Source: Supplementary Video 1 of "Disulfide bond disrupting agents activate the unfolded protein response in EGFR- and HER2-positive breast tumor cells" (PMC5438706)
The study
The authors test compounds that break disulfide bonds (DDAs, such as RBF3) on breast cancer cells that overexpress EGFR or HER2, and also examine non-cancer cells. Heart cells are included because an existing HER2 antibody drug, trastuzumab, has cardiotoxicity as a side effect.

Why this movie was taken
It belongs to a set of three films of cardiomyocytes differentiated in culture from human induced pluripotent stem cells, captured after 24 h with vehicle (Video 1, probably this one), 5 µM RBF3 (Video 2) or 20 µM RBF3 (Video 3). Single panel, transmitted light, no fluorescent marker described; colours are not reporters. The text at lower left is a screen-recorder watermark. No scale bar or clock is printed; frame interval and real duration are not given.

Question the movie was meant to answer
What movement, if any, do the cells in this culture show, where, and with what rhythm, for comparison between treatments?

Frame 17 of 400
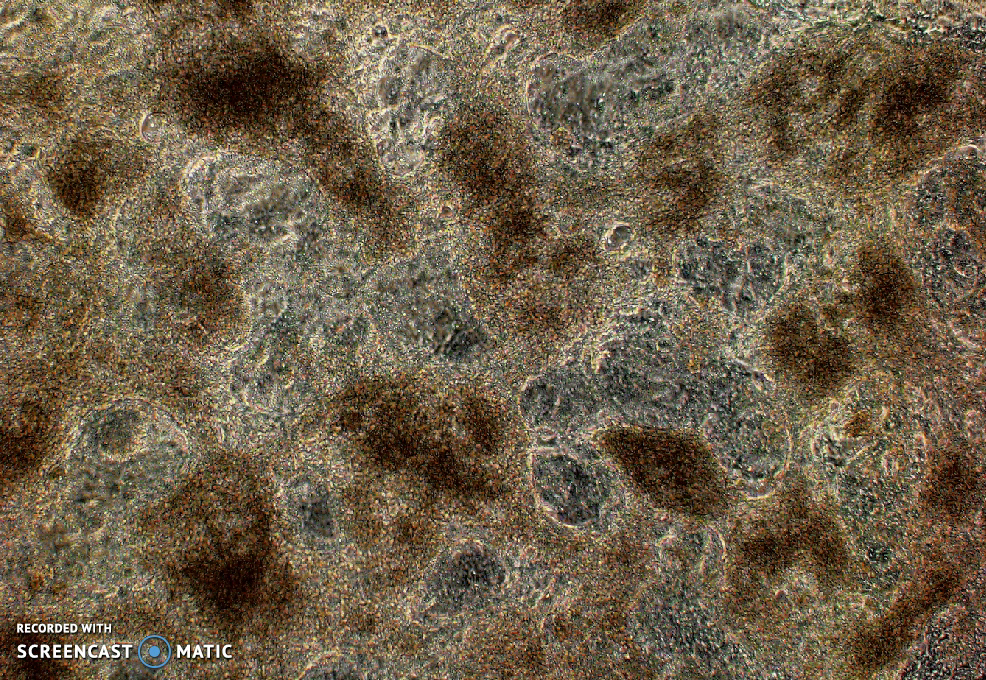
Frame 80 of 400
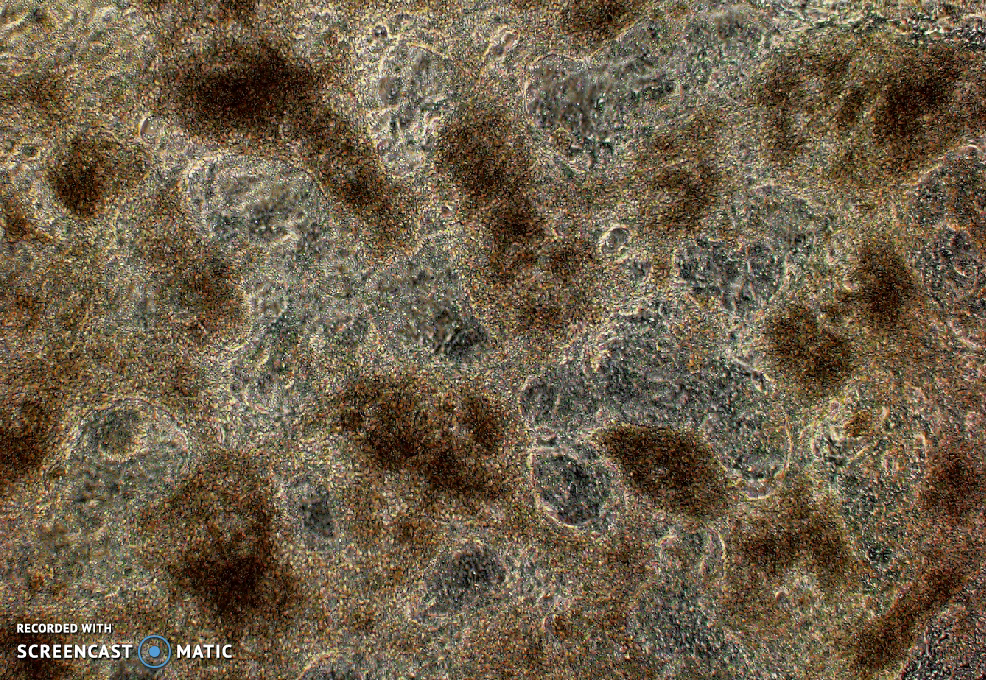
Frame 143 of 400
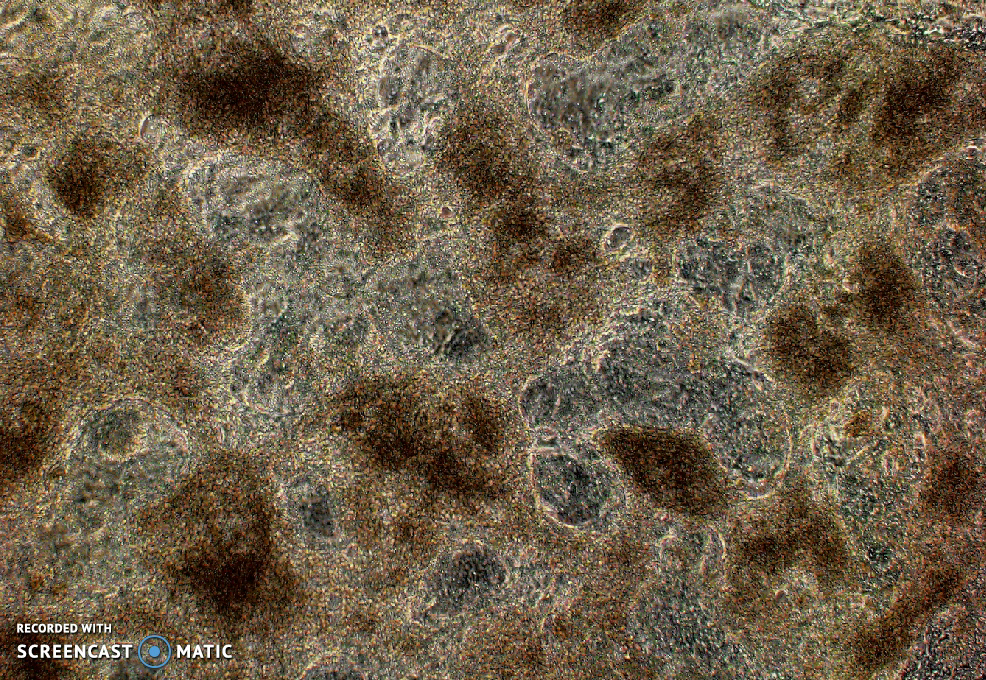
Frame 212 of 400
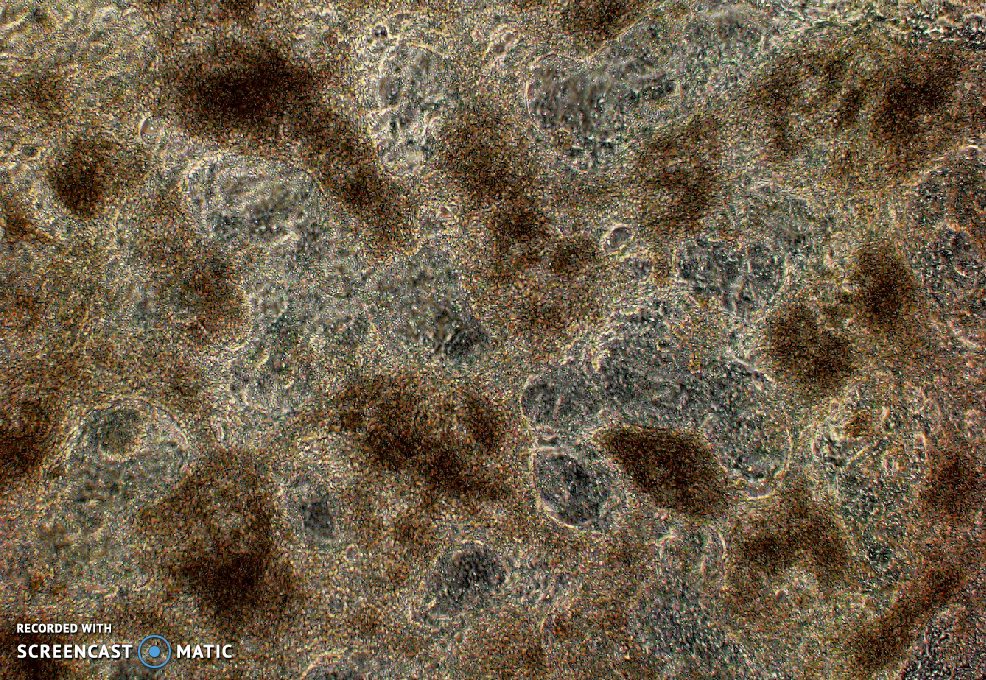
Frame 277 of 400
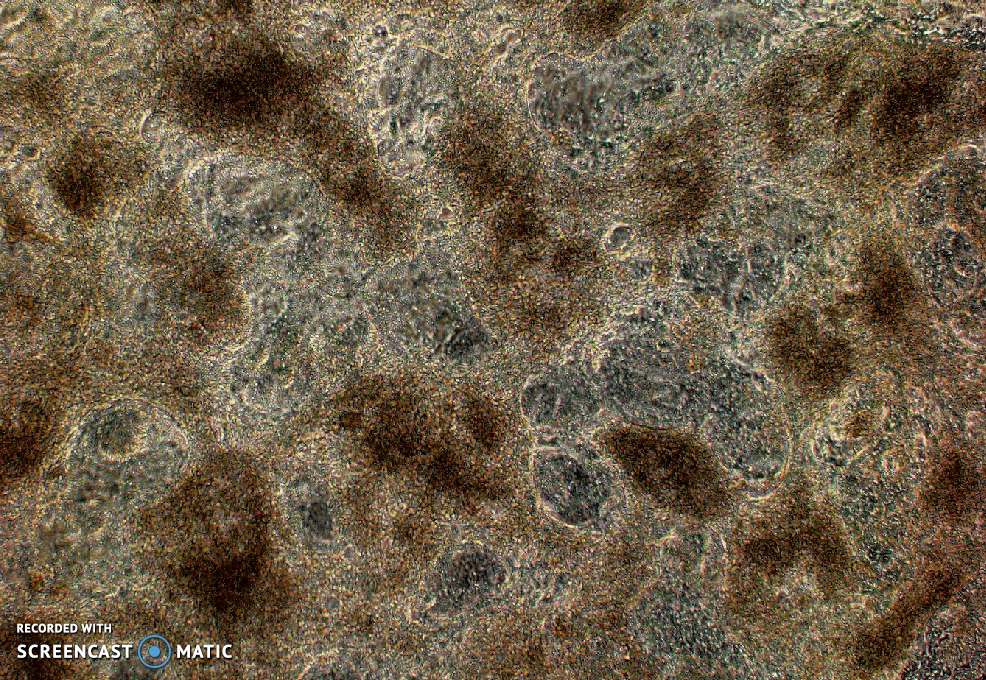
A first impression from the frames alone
The central mound drops beats in whole-number groups: 5:4, 4:3, 8:7, 6:5. The ring peaks listed in the notes, grouped between pauses (19 to 86, 86 to 142, 142 to 254, 254 to 337), give 4, 3, 7 and 5 ring intervals. At the paired mounds' 13.9-frame cycle, the same spans hold about 5, 4, 8 and 6 paired beats. Exactly one beat is lost per group, which also accounts for the 27 versus 22 totals. Pauses of 21-24 frames are shorter than two paired cycles, as in Wenckebach periodicity. A free-running slower pacemaker should drift smoothly without pauses, so the ring territory is probably driven across a marginal junction and intermittently fails. The ratio varies without visible intervention, which suggests the junction sits near its failure threshold. The grouping is measured from movement; block is inference.

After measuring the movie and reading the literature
Heart-cell patch drops beats in whole-number groups
In one dish of human stem-cell-derived heart cells, a central patch falls further behind its faster right-hand neighbour over several beats, misses one and starts again, in four complete groups (5:4, 4:3, 8:7, 6:5) that resemble the Wenckebach rhythm of a partly blocked heart, although the film cannot show whether a signal was actually blocked.

What cannot be shown comes first: there is no voltage, calcium or pacing here, so block at a junction stays untested, and the one mechanism test I could run ended in a tie.

The supplement's still identifies this movie as Video 1, vehicle. The field divides into territories with their own rhythms: right-hand 13.86 frames per beat, upper-left 14.62, lower-left 15.89, and an irregular central patch.

The first reader's observation holds. Two tracking methods give 23 central beats with five pauses of 21-25 frames among intervals of 13.8-16.2. In 4 of 4 complete groups exactly one right-hand beat is lost; post-pause spacing is 5.05, 3.93, 7.96 and 5.99 right-hand cycles, and not whole for the other two territories (p about 0.001 after correction). Lag rises in 15 of 17 steps. The centre avoids part of the right-hand cycle far more than shuffled intervals do (p=0.0003), while three control pairs of steady territories show nothing. Recorder stutter is excluded because neighbours stay regular through the pauses. Passive pulling is unlikely: in held-out time the neighbours' rhythms explain 22% of the patch's motion, its own clock 64%.

In form this is Wenckebach periodicity, partly atypical: intervals shorten in 8 of 11 steps, and the longest group lengthens again before its pause.

The interpretation is only partly supported. The first reader's argument removes an uncoupled slow pacemaker, not a coupled one. Fitted conduction and pacemaker models predict the next beat equally badly, no better than a constant interval in cross-validation, and recovery times before dropped and conducted beats overlap. I put conduction failure at about 45% and a coupled pacemaker at about 40%. A weak lower-left influence is not excluded (gap p=0.03 and 0.07).

One of two other movies repeats it, less securely. In s004 (20 µM) a middle patch loses beats of a left rhythm 5, 4 and 4 apart, but the whole-movie phase tests give p=0.08 and 0.035. In s003 (5 µM) no clean grouping was shown. One field per condition allows no drug conclusion.

The paper reports only unaltered beating rate. The nearest opened work is a graft with intermittent coupling and one Wenckebach-like preparation that failed its test (PMC12477673). What is left as new is small: four consecutive N+1:N groups between unpaced neighbours in one dish. Ten searches of open papers found no such report; older culture work may lie outside them. Pacing the right-hand territory at several rates under voltage imaging would decide.

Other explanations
1) Slower pacemaker in the patch, weakly coupled and slipping phase, about 40%. FOR: at least four rhythms in the field; grouped beats in a toy oscillator; fits as well as conduction; entrainment in iPSC-CM spheroids (PMC12900431). AGAINST: the unfitted toy lengthened intervals towards the pause, whereas 8 of 11 steps here shorten.
2) Uncoupled slower pacemaker, under 3%. AGAINST: two interval classes (about 15 and 21-25), whole-number spacing, phase gap.
3) Passive pulling by neighbours, under 5%. FOR: mixed shapes at patch edges. AGAINST: in held-out time the three neighbour rhythms explain 22% of the patch's motion and its own beat clock 64%; at four places around the patch from which the clock was not taken, 11-25% against 41-61%; right-hand and lower-left controls go the other way (0.63 against 0.02; 0.76 against 0.14). Beat times came from the whole movie, so the hold-out is not fully independent.
4) Screen-recorder stutter, under 1%. AGAINST: three territories stay regular through every pause.
5) Driven by another territory. Upper-left: no support. Lower-left: no whole numbers, but gap p=0.03 and 0.07, so a weak secondary influence is not excluded.
6) Mechanical (stretch) coupling instead of electrical: untested.

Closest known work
NEAREST, opened at keyword passages: PMC12477673. iPSC-CM engineered tissue in rabbit heart, intermittent coupling at 2:1 to 4:1, with one 'Wenckebach-like' preparation of progressively increasing delay that failed their Rayleigh test. Same: human iPSC-CM tissue intermittently following a faster driver. LEFT AS NEW: consecutive N+1:N groups between unpaced neighbours in one dish, with a passing phase test; no voltage or calcium here, whereas they had calcium and ECG.
PMC12900431 (opened at passages): paced hiPSC-CM spheroids, locking ratios explained by phase resetting; supports the pacemaker rival; pacing is imposed.
PMC8920264 (opened at passages): pacemaker shifts in stem-cell cardiomyocyte sheets; no Wenckebach passage returned.
PMC4935945 (opened at passages): simulated Wenckebach 1:2 block at a heterogeneity.
Abstracts only: PMC11604727 (group beating known since 1873), PMC12905712 (exit block with shortening intervals), PMC8178324 (synchronised clusters).

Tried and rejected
Component analysis mixed the rhythms. Several central sites missed or merged beats through neighbours' pull; x 590-660 was cleanest, a choice made after seeing the traces. The far upper-right site seems to miss beats, possibly from cancelled pull, and was not used as driver. A lower central site gave 22 peaks with different spacing. First passive-pull test used the patch's own clock in-sample (44% against 75%); replaced by held-out time. One simulated conduction setting settled to 1:1. Fitted models: tie, neither beats a constant interval in cross-validation. s004 from its fourth beat onward gives concentration p=0.0001 but gap p=0.06; that cut was chosen after seeing the data. In s004 another site and the upper-right corner show no phase preference, and a second stage of dropping was not established. Propagation direction not mapped. 'Ring' and 'paired mounds' were matched by timing, not by a given position.

